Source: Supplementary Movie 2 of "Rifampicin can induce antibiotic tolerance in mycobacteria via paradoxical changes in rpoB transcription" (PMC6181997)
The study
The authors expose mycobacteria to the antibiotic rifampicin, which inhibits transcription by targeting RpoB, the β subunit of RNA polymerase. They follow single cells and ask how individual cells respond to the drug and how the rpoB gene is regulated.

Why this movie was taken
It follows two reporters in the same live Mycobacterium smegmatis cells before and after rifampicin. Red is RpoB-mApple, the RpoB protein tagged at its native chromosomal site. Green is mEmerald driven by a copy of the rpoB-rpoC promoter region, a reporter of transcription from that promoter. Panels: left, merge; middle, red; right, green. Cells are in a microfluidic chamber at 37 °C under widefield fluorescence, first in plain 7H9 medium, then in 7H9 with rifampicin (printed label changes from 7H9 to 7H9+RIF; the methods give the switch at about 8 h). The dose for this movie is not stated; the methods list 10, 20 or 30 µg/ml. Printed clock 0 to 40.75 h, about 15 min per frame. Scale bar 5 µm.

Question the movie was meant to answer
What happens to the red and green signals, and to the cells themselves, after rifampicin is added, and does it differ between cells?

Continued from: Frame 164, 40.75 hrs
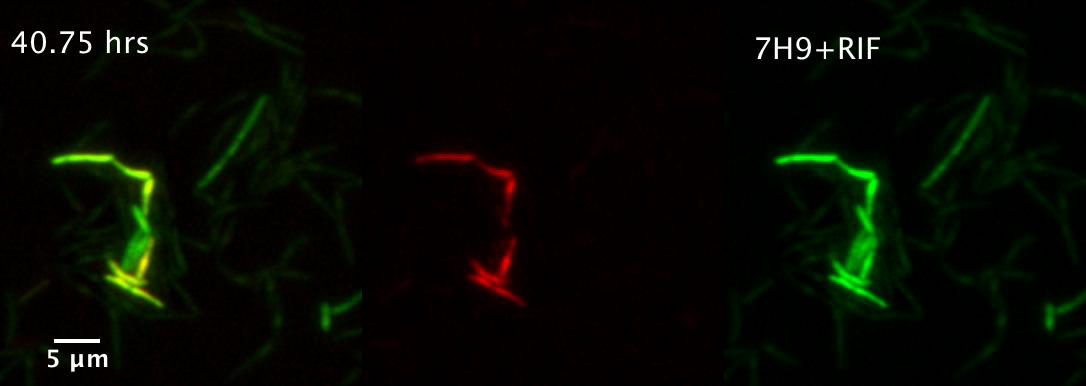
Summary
RpoB is both an essential subunit of RNA polymerase and rifampicin's target, so a cell can raise its own target only if some polymerase still works. In drug-free medium (0 to about 2.75 h) the *M. smegmatis* cells grow, divide by V-snapping and hold both reporters fairly even. After the switch to rifampicin (label by 3.00 h) a few divisions finish, then most cells stop lengthening. Their RpoB-mApple contracts into foci and declines together, to little more than half by 8.50 h and about a tenth by 20.75 h, while mEmerald falls far less. One arrested rod abruptly loses mEmerald between 9.75 and 10.00 h but keeps RpoB-mApple, probably because its membrane was breached.

From about 4.50 h a few cells gain both reporters, so they are probably still transcribing rpoB. The long rod divides once (13.75 h) and the right-edge lineage twice (11.25 and about 17.25 h); then both stop growing and lose RpoB-mApple. The cluster responders instead keep dividing: around 13.50 h, by 23.50 h, at 33.25 to 33.50 h, and then in one branch by 36.00 h and in the other by 38.50 h. Even there, the older inner daughters stall while the outer lineages grow, leaving a small surviving family among mostly arrested, still visible cells.

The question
The movie clearly shows that responses differ between cells. By 8.50 h the long rod, cluster cell and right-edge cell are bright in both reporters among dim neighbours. Frames from 4.50 to 8.50 h support induction, because levels rise in isolated, lengthening cells. At 26.00 and 40.75 h, only the cluster lineage keeps strong RpoB-mApple, and it divides. In other work, rifampicin raises rpoB-rpoC expression by relieving one promoter from a restraining neighbour (PMC7242378), which fits the rising mEmerald, but the movie does not test that route.

It answers only partly what this does for the cells. Raised RpoB precedes growth but does not guarantee it, and causation is untested. With few responders, unstated dose and no drug uptake measurement or resistance test, it cannot separate higher target level from lower exposure or mutation. The brightest cells reach the display maximum, so later rises in them cannot be read. Vanished cells may have lysed or detached.

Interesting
Sisters diverge. The long rod's partner in the V stays dim from the start of the response, and from 26.00 to 31.25 h the outer cluster daughters keep RpoB-mApple while the inner ones lose it. Unequal inheritance of poles, polymerase or drug efflux could explain this. The divergence is clear, the cause uncertain. Pole-age labelling with a fluorescent rifamycin, across many lineages, would test it.

Polymerase gathers into foci in arrested cells by 8.50 h, perhaps because nucleoids compact when transcription fails. I am confident of the foci, less so of compaction: in *E. coli* rifampicin contracts nucleoids only briefly before they expand (PMC4488752). Imaging a DNA-binding marker alongside RpoB would test it, as would rifampicin-resistant RpoB.

RpoB-mApple disappears without growth: the long rod's daughters stop lengthening by about 12.50 h, before they snap apart, and the survivor nearly loses RpoB-mApple by 26.00 h while keeping mEmerald. Stalled or unassembled RpoB may be degraded, so mEmerald brightness alone can overstate current promoter activity. Confidence is low to moderate, because mApple may bleach faster. Varying light dose, measuring untagged RpoB by immunoblot after blocking translation, and using a short-lived mEmerald would separate these.

